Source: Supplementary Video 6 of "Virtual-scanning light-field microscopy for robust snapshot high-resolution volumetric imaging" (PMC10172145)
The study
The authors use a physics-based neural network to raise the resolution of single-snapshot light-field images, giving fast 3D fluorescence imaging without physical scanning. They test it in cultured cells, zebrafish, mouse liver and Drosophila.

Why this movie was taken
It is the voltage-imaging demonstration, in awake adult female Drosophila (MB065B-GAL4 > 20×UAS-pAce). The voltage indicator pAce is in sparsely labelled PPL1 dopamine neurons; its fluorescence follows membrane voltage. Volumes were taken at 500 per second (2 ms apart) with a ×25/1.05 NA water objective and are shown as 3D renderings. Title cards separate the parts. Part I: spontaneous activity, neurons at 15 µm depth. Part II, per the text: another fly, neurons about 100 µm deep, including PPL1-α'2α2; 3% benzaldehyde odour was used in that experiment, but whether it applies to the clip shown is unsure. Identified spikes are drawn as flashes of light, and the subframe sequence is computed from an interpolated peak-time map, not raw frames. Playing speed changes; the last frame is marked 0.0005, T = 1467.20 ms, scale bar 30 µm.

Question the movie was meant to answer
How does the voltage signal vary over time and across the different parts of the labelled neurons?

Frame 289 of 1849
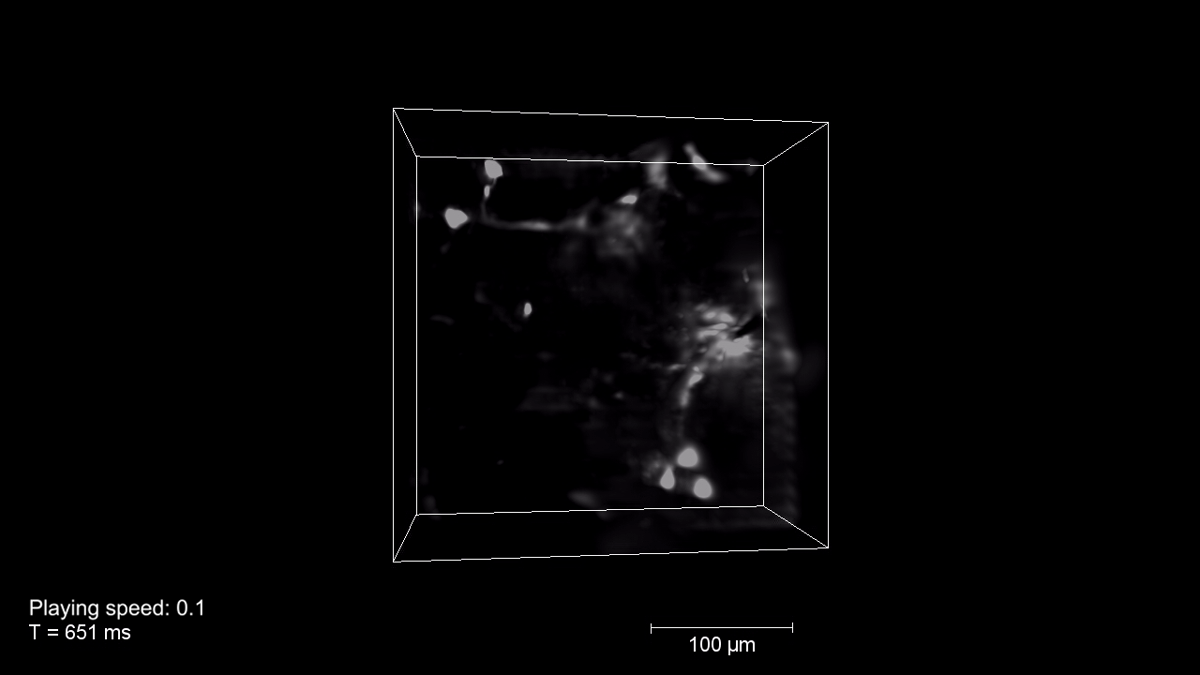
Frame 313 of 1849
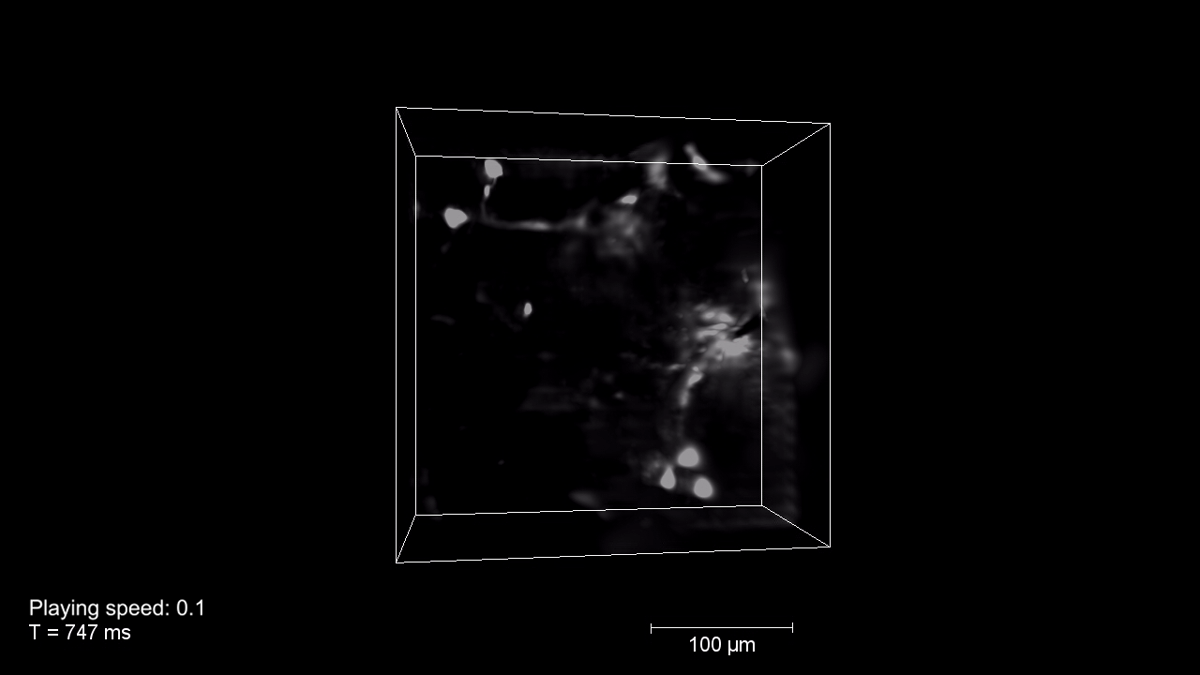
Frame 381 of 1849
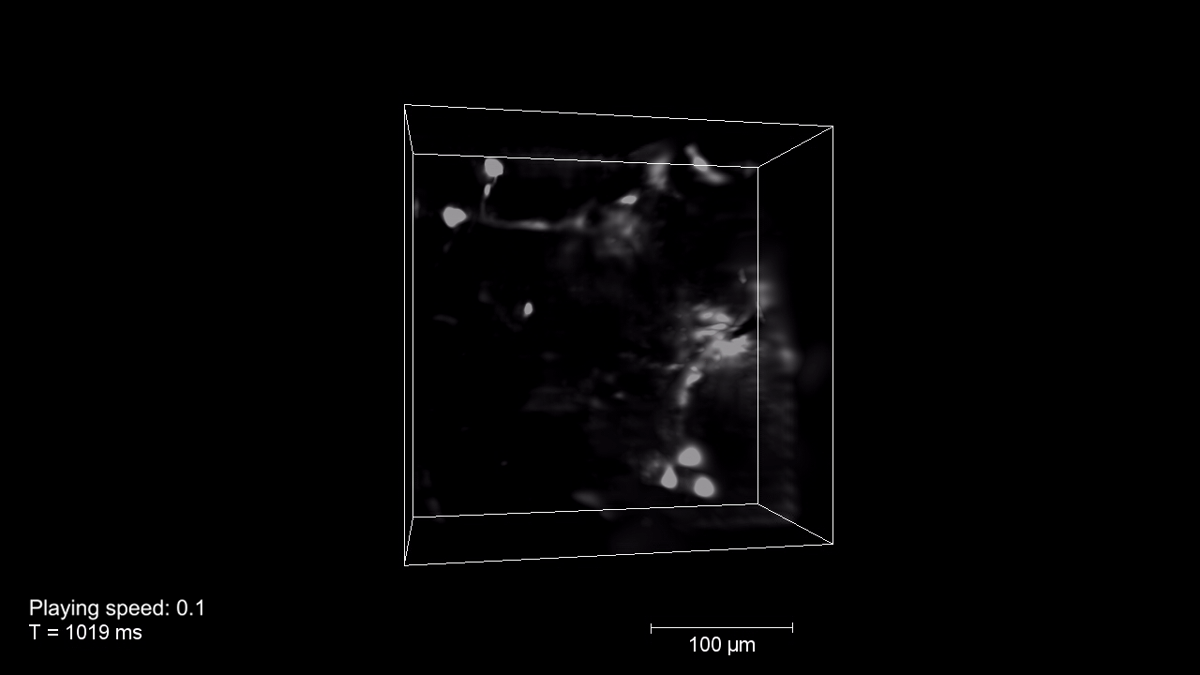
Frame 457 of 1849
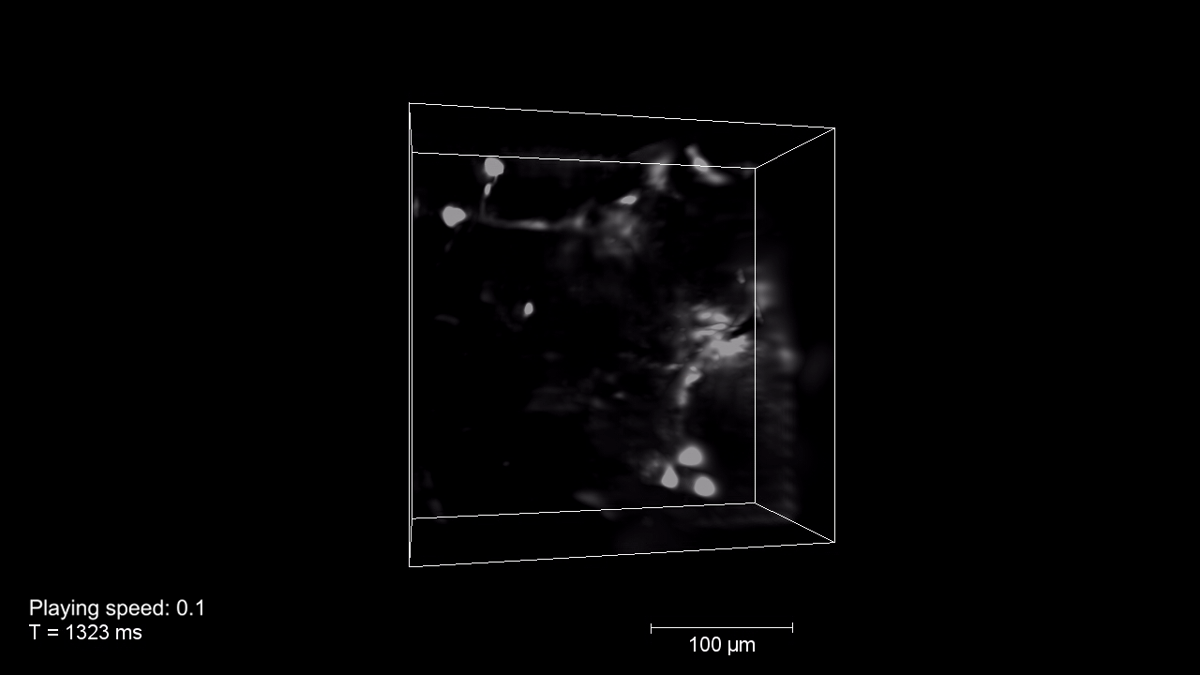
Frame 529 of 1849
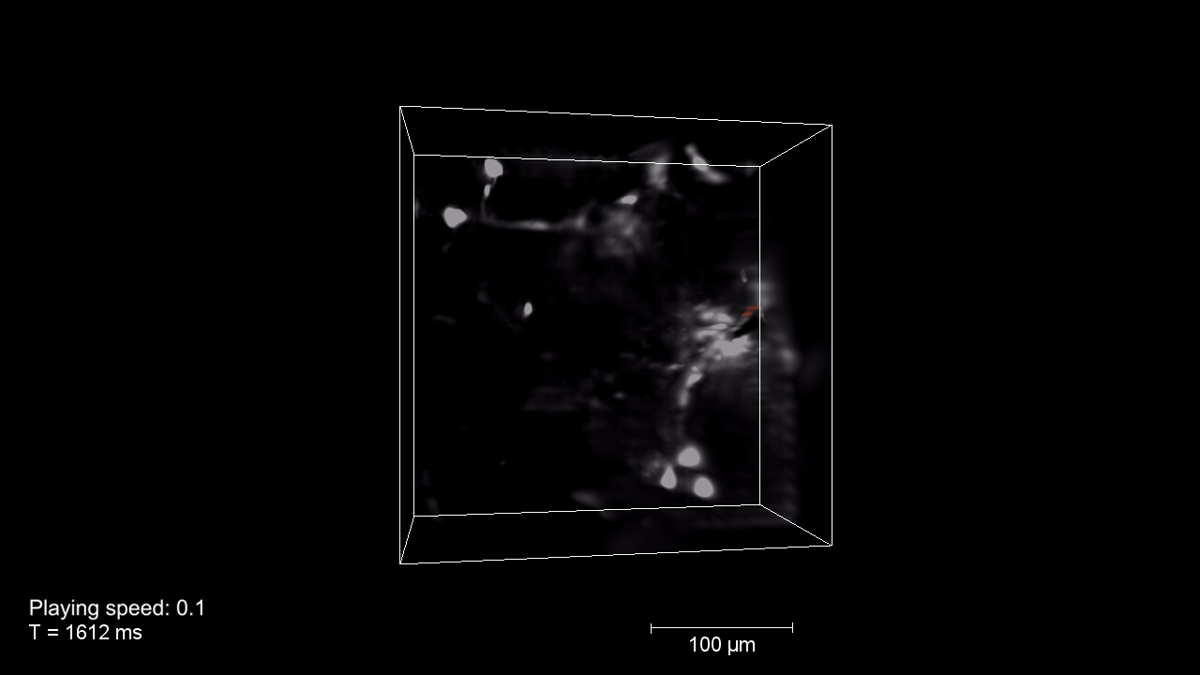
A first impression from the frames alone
The side-branch neuron's spikes are marked at soma plus arbor early on, but only at the soma after about 3.3 s. The notes give individual times for 14 of the 15 side-branch soma events. Up to 3293 ms, seven of nine included the arbor (170, 474, 971, 2156, 2460, 2845 and 3293 ms; exceptions 1131 and 2988 ms). After that none of five did clearly (3725, 3805, 4093, 4478 and 4702 ms). Frames 741 and 1057 show the contrast. If order did not matter, all seven arbor events falling among the first nine would have a probability near 0.01, but I chose the split after seeing the data. The arbor was still marked at 3917 and 4173 ms, so it had not become undetectable. Possible causes are conduction failure into the arbor, a moved initiation site, bleaching of a dim arbor, or another cell contributing the later soma events.

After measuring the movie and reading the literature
Strong branch flashes drop out late; cause unproven
In one cell of one fly, strong branch flashes accompanied 7 of the first 9 cell-body spike flashes and 0 of the last 5, but faint branch specks remained in 4 of those 5, so thresholded graphics and small numbers are the likeliest cause and failed spike conduction is not shown.

The test that would decide this, averaging raw soma and arbor signals around each spike, cannot be run: only a rendered movie is available, decoded every 16 ms. What follows concerns one cell in one fly.

Seen: a strong arbor flash accompanies 7 of the first 9 side-branch soma events and 0 of the last 5. Early pairing is real, since arbor colour appears in 8% of other early frames. Late soma flashes are as large as early ones. But 'only at the soma' overstates it: faint arbor colour remains in 4/5 late events against 15% of late non-event frames (p=0.002; 3/5 against 12% at a stricter level), and most other regions show no such excess. The early-late difference gives p about 0.04 after allowing for choice of split at a high pixel threshold, but 0.20 and 0.80 at lower ones.

Cause is untested. I favour a short run of events in threshold-gated graphics, at about 55%. Methods state that ROI peaks above 2% dF/F are drawn as flashes. In a control arbor, the 26 spikes plotted in Fig. 6e match movie flashes, yet ten are weak and four missing in decoded frames. Its very large flashes also end, 10 before 2.9 s and none after, although plotted spikes look nearly as tall by eye.

Several measurements speak against this. Arbor flashes without the side soma stay strong about as often (4/9 early, 3/7 late), so there is no general arbor fading; the control's decline in matched spikes is not significant (10/18 against 2/8, p=0.22). Time is also mixed with firing interval: strong arbor flashes follow 6/8 intervals of 300 ms or more and 0/5 shorter ones (Mann-Whitney p=0.063, post hoc). That fits interval-dependent weakening, but two late events after 432 and 384 ms also lack strong colour, and another definition gives p=0.18. A shared arbor is possible too: the other soma's large events have strong arbor partners in 0/4 early and 2/2 late cases (p=0.067).

Fig. 6 (all panels) and all three Reporting Summary pages contain no trace of this soma and arbor. The nearest paper opened, PMC11525173, images PPL1 spikes with pAce and shows MBON spike spread from 846-spike averages; a time-varying soma-arbor relation in one PPL1 cell would be new, but is not established. Purkinje axons do lose fidelity in fast evoked trains (PMC3880351), a different regime. I put the biological reading at 10%.

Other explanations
1. Two cells share the tract and arbor (about 17%). For: arbor flashes without the side soma continue late (3/7 strong). Strong flashes accompany the other soma in 0/4 early and 2/2 late of its large events (p=0.067). Against: ownership unresolved, small counts. Untested: single-cell labelling.

2. Interval-dependent or lasting weakening of arbor spikes, or a moved initiation site (about 12%). For: 0/5 strong at intervals under 300 ms against 6/8 at longer ones, full-size late soma flashes. Against: two late events at 384-432 ms also lack strong arbor colour; faint colour in 4/5; counting any soma or arbor mark as the previous event weakens it (p=0.18); spikes may be missed between decoded frames. Untested: raw amplitudes.

3. Bleaching or lower signal-to-noise (about 6%). For: F0 is a whole-series mean and no bleach correction is described in the passages read. Against: strong arbor flashes at 3.6-4.2 s; 3/7 late non-side arbor marks are strong. The flat grey arbor may be a static template, so it is uninformative.

4. View rotation hiding the arbor (unlikely): frames 1025, 1105 and 1169 are strong in similar views.

5. Chance coincidence of soma and arbor marks: excluded early (7/9 against 8%, p about 1e-6).

About 10% is left for causes not considered.

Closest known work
Nearest: PMC11525173 (opened, passages), voltage imaging with pAce in PPL1 neurons and MBONs, MB065B among its lines. Same indicator, neuron class and 40-ms median spike detection. It shows subcellular spread of an MBON spike averaged over 846 spikes, with bleach correction. Not found in the passages read: single-spike soma against arbor comparison in a PPL1 neuron over time. That is all that would be left as new, and it is not established here.

PMC5830414 (opened, passages): PPL1-alpha'2alpha2 and alpha'3 spikes imaged in axonal regions, bleach corrected; no soma-arbor comparison in the passages read.

PMC3880351 (opened, passages): paired soma and axon-terminal recordings in Purkinje cells show propagation fidelity falling during evoked trains, with 100, 150 and 200 Hz tested. Same general idea; the events here are 80 ms or more apart as decoded, so the regime differs.

PMC7462615 (not opened, abstract in search): GABA-A receptors limit spike propagation in mouse dopamine axons.

PMC10172145 (opened): source paper.

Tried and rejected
- Chance soma-arbor coincidence: rejected early.
- Global fading of the arbor display: not supported; strong fraction of non-side arbor marks 4/9 early, 3/7 late. Goes against my preferred reading.
- Decline in the control arbor: mixed; 10 against 0 very large flashes, but hits 10/18 against 2/8, p=0.22, and trends p=0.06-0.2.
- Interval effect: suggestive, p=0.063 and 0.043, post hoc; p=0.18 with another definition of interval. My first version said there was no sign of faster firing; that is withdrawn.
- Colour specks as whole-frame noise: not supported in four of five other regions; the distal arbor had 3/5, not above its own base rate.
- Arbor flash shifted to the neighbouring decoded frame: none beside the five late events; shorter delays untestable.
- Bleaching from grey level: uninformative.
- Rotation: rejected.
- Smaller late soma flashes: not seen.

